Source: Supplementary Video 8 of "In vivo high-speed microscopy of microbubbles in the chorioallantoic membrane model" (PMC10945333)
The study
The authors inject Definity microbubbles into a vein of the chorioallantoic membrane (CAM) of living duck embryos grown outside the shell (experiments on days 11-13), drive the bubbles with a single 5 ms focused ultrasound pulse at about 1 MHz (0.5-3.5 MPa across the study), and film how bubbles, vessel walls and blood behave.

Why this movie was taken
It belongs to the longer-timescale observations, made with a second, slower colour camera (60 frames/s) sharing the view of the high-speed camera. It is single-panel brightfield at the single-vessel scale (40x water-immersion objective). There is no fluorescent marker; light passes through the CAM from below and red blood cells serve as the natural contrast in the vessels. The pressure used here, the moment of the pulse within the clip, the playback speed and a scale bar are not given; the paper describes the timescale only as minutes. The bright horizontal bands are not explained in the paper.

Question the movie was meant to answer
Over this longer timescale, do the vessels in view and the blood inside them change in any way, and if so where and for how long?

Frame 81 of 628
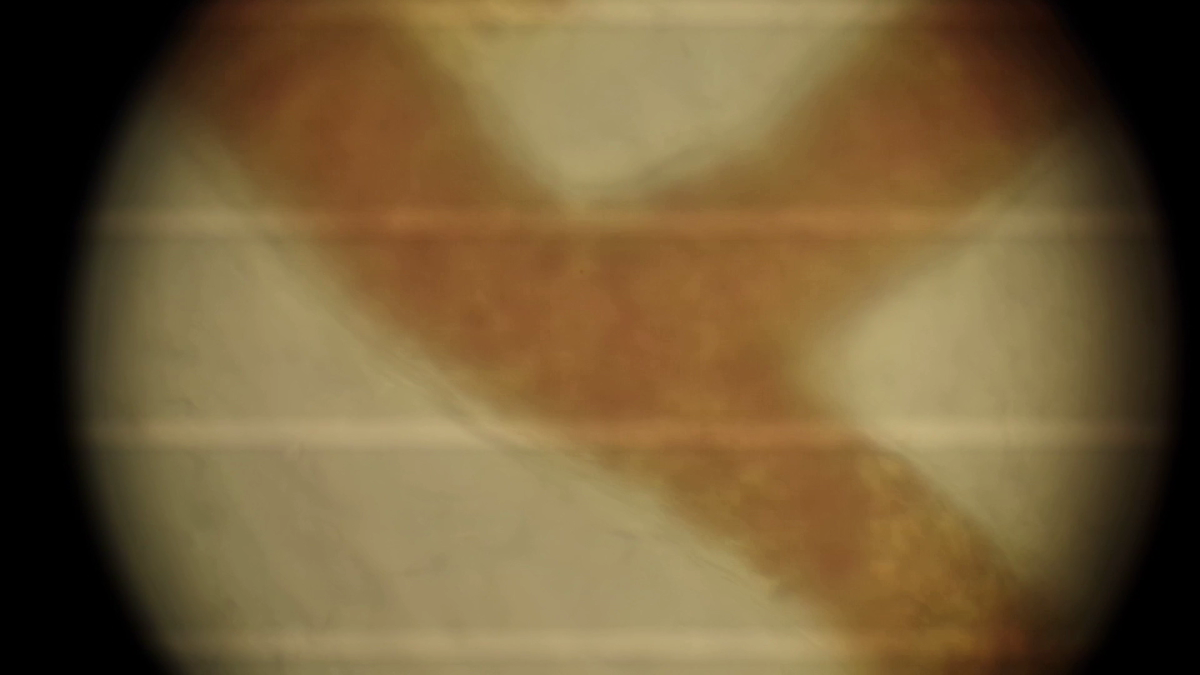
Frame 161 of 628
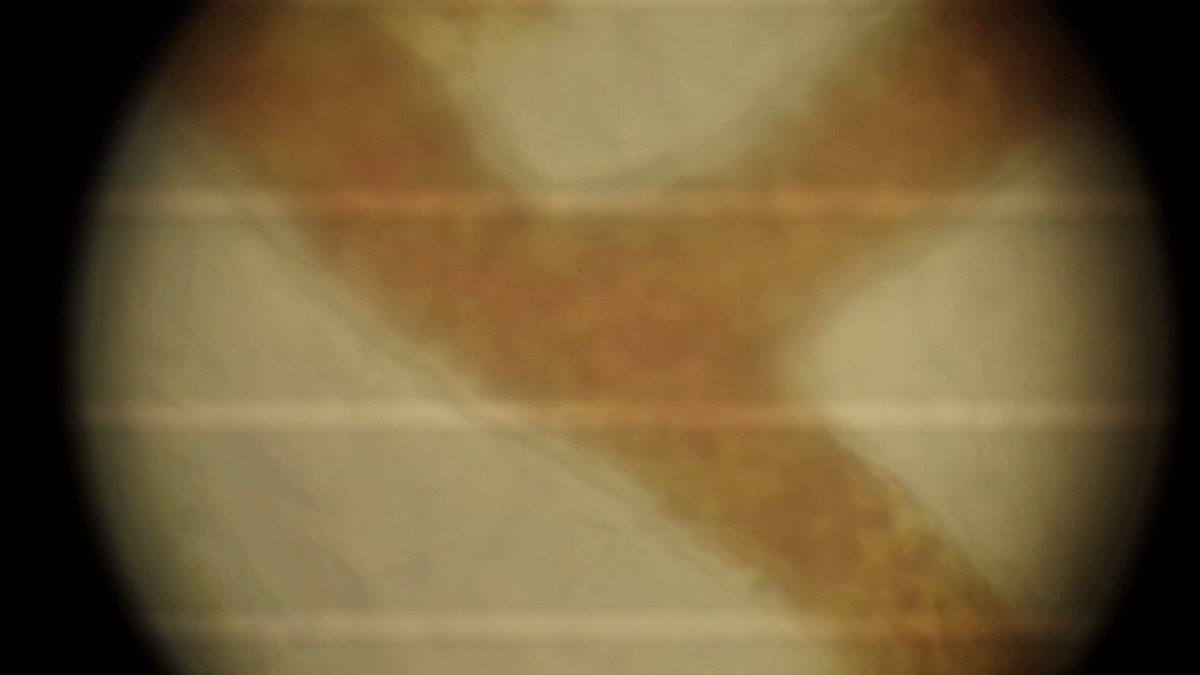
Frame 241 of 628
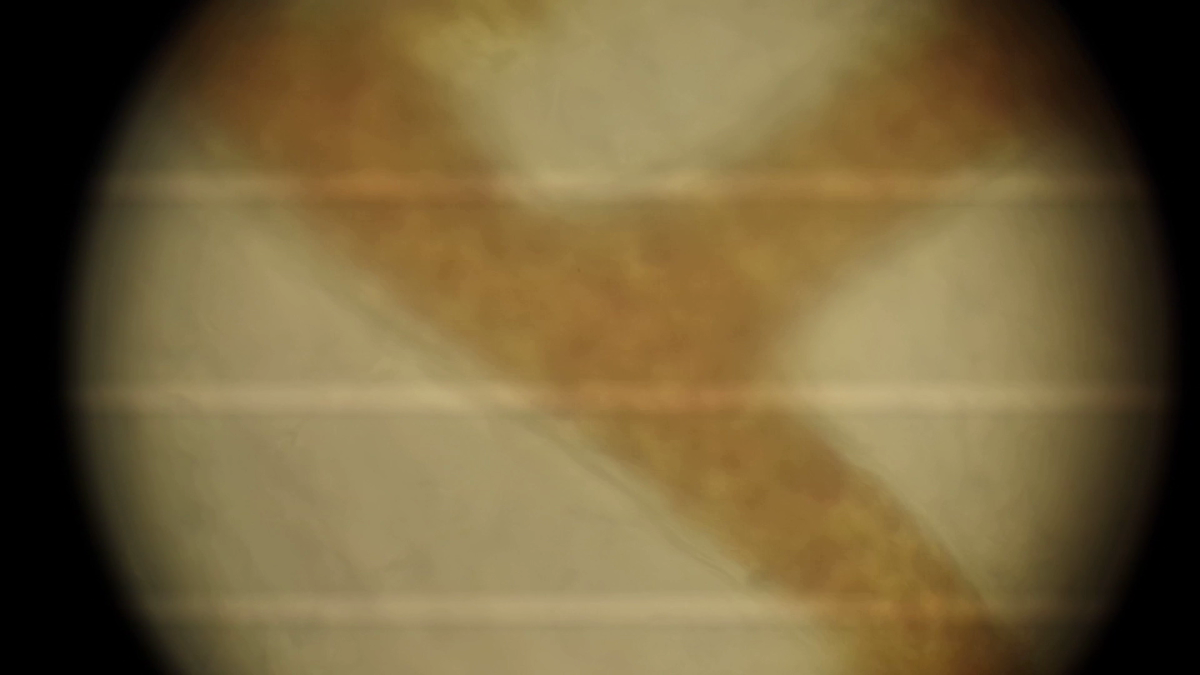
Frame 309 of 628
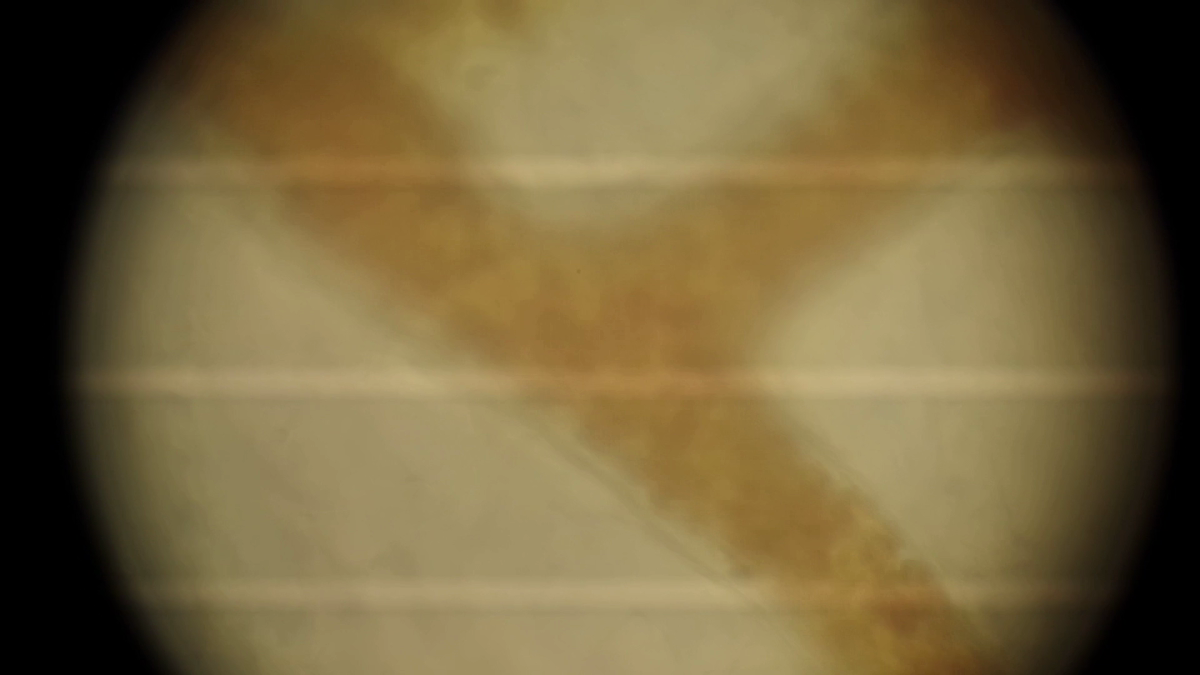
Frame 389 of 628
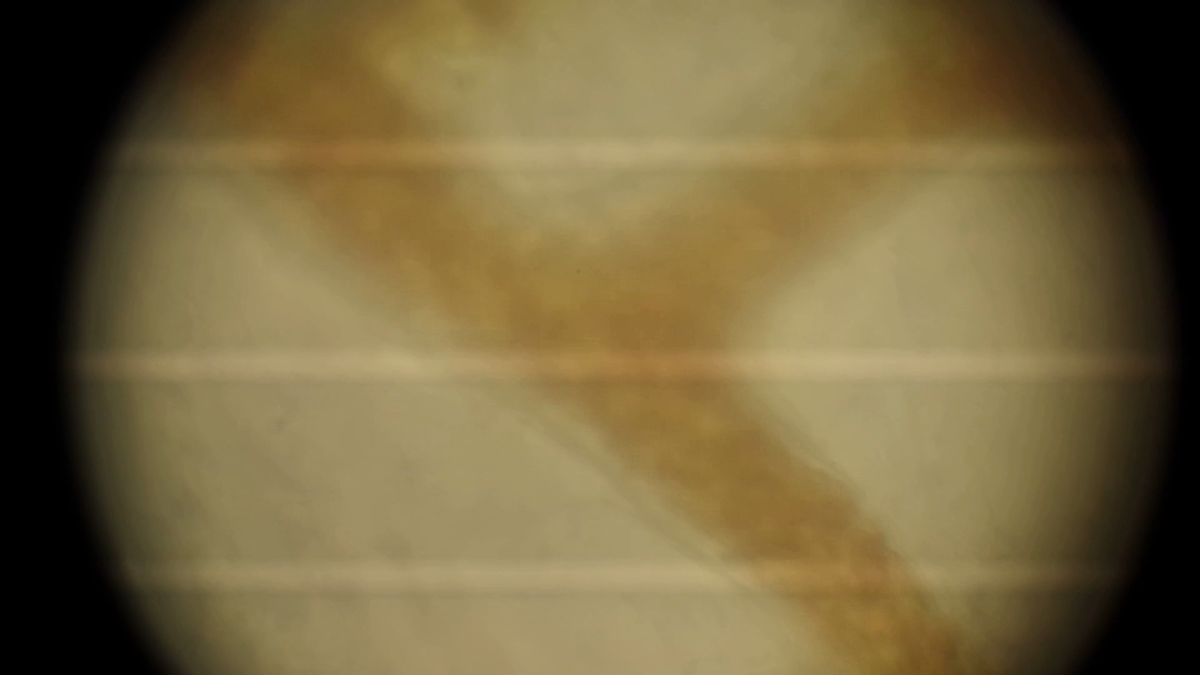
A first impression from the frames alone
Slow, nearly steady, unrecovered narrowing of a whole junction while blood keeps moving. Seen: from between frames 81 and 161 the blood-filled width falls gradually to about half in the upper-right limb, lower limb and junction, and about two thirds in the upper-left limb, with no reopening by the end. The flanking stroma closes in, and the outer wall contour keeps its distance from the red cells, so the vessel itself shrinks. The authors list this clip as global vasoconstriction with red-cell leakage downstream, so the event is known but its mechanism is not. Inference: the progressive course could be smooth muscle shortening under an accumulating constrictor, a signal conducted between wall cells, or elastic recoil as a leak lowers distending pressure. Continued filling and changing mottling argue against arrested flow, but do not separate these causes.

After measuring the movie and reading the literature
Vessel junction shrinks after ultrasound bubble injury
In one movie of one duck embryo, a vessel junction slowly shrank to about half its width within about a minute of an ultrasound bubble pulse, as the authors already report, and blood-coloured material had appeared beside one branch before the shrinking began; the cause of the shrinking is untested.

Mechanism cannot be tested here: there is no pressure record, no drug, and no pulse-free or bubble-free control. What follows is one event in one embryo.

The first reader saw a three-limbed junction of the duck chorioallantoic membrane narrow slowly, throughout and without recovery. That is correct in 6 of 6 transects. Final widths are 0.45 of the start in the upper-right limb, 0.49-0.54 in the lower limb, 0.54 at the junction and 0.69 in the outer upper-left limb; nearer the junction the upper-left limb ends at 0.45. At the lower limb, flanking tissue approaches by about 77 px while the lumen loses 80-96 px. The outer contour keeps its distance from the red cells in two transects and is unreadable in two others. The vessel itself shrinks.

Blood probably keeps moving: mottling is uncorrelated between kept frames to the end. The test is imperfect. It detected the clot of Video S7 but hardly that of S13, and slowing is not excluded.

The reading missed the beginning. Between frames 21 and 23 the outer upper-left limb widens by 11%, with 2% or less in the upper-right and lower limbs and a brief small rise at the junction. From then on blood-coloured material spreads beside it at the top edge. The first step of that signal may be the widened limb itself. The junction, lower and upper-right limbs narrow only from frames 65-89. The pulse at this moment, and the material being escaped blood, are inferences; if right, the leak is partly inside the field the authors' legend calls clear of it.

Paling is ambiguous. Green-versus-red absorbance falls more than width in 5 of 6 transects, plain green in 4 of 6, plain blue in 2 of 6, blue-versus-red in essentially none. It leans only slightly towards lost pressure and red cells. I rate passive pressure loss and active constriction equally, about 45% each.

Of four other movies, two show some sustained limb narrowing (S7, S13), none shrinks in every limb, S9 widens, and S12 is too short.

The source paper already reports the event: the Video S8 legend calls it global vasoconstriction from downstream leakage, and Figure S7B-ii shows this junction at 0 s and 1 min. Ultrasound alone narrows chick CAM vessels to 57% over minutes (PMC9232457), and constriction follows capillary microbleeds in mouse brain (PMC11406265). The finding is real and known. What is left is an order of events seen once, with a possible in-view leak.

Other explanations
1. Active smooth-muscle constriction (direct or bubble-triggered spasm, spilled-blood constrictor, or conducted signal), about 45%, equal to the leading reading. For: size of the change; ultrasound without bubbles constricts chick CAM vessels to 57% (PMC9232457); constriction after capillary microbleed (PMC11406265). Against: published CAM spasm is slower (first seen 3 min, maximum 8 min); paling, if real, needs something more. 
2. Red-cell column thins while walls stay, under 3%: contradicted by tissue approach at the lower limb and by wall contour in 2 of 4 transects (the other 2 unreadable). 
3. Focus, drift or display artefact as the whole cause, under 3%: tissue and vessel move together; no splice. 
4. Embryo-wide fall in output or blood volume, about 5%: fits all-limb shrinkage; timing after frame 23 argues against it. 
These pixels do not separate active from passive causes.

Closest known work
Nearest: PMC10945333 (opened), the source, which reports this same event and blames downstream leakage. Left as new: only the time course, the one-limb widening at frame 23, and the blood-coloured patch inside the field before narrowing (1 movie). 
PMC9232457 (opened at passages): ultrasound vasospasm in chick CAM, 77% at 3 min, 57% at 8 min, lasting 20 min. Same membrane type and similar final width; differs in continuous 3 MHz for 60 s, no bubbles, no blood leakage seen, slower. 
PMC11406265 (opened at passages): laser capillary rupture in mouse brain, microbleed then hyperacute constriction within 10 min. Similar order; different tissue, vessels and trigger. 
PMC8395146 (not opened, abstract opening only): pial microvasospasms after subarachnoid haemorrhage.

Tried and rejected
Raw mottling correlation suggested late stasis (junction 0.04 to 0.78); in the junction it fell to 0.16 after removing band rows, so mostly bands, but lower limb 0.56 and upper-right 0.34 remained and are ascribed, not proven, to fixed texture. Separate red absorbance was erratic (0.00-2.00) and unusable; blue-versus-red did not show paling beyond narrowing. A frame-difference spike for the pulse was not found, so the pulse at frame 22-23 is inferred. Wall-contour detection failed at LOW and JUNC. A first stroma-tracking run crashed and was rerun; one correlation run returned nothing. Flow direction and vessel type were not obtained. Playback rate may change in the first ~30 kept frames, so seconds are not quoted.

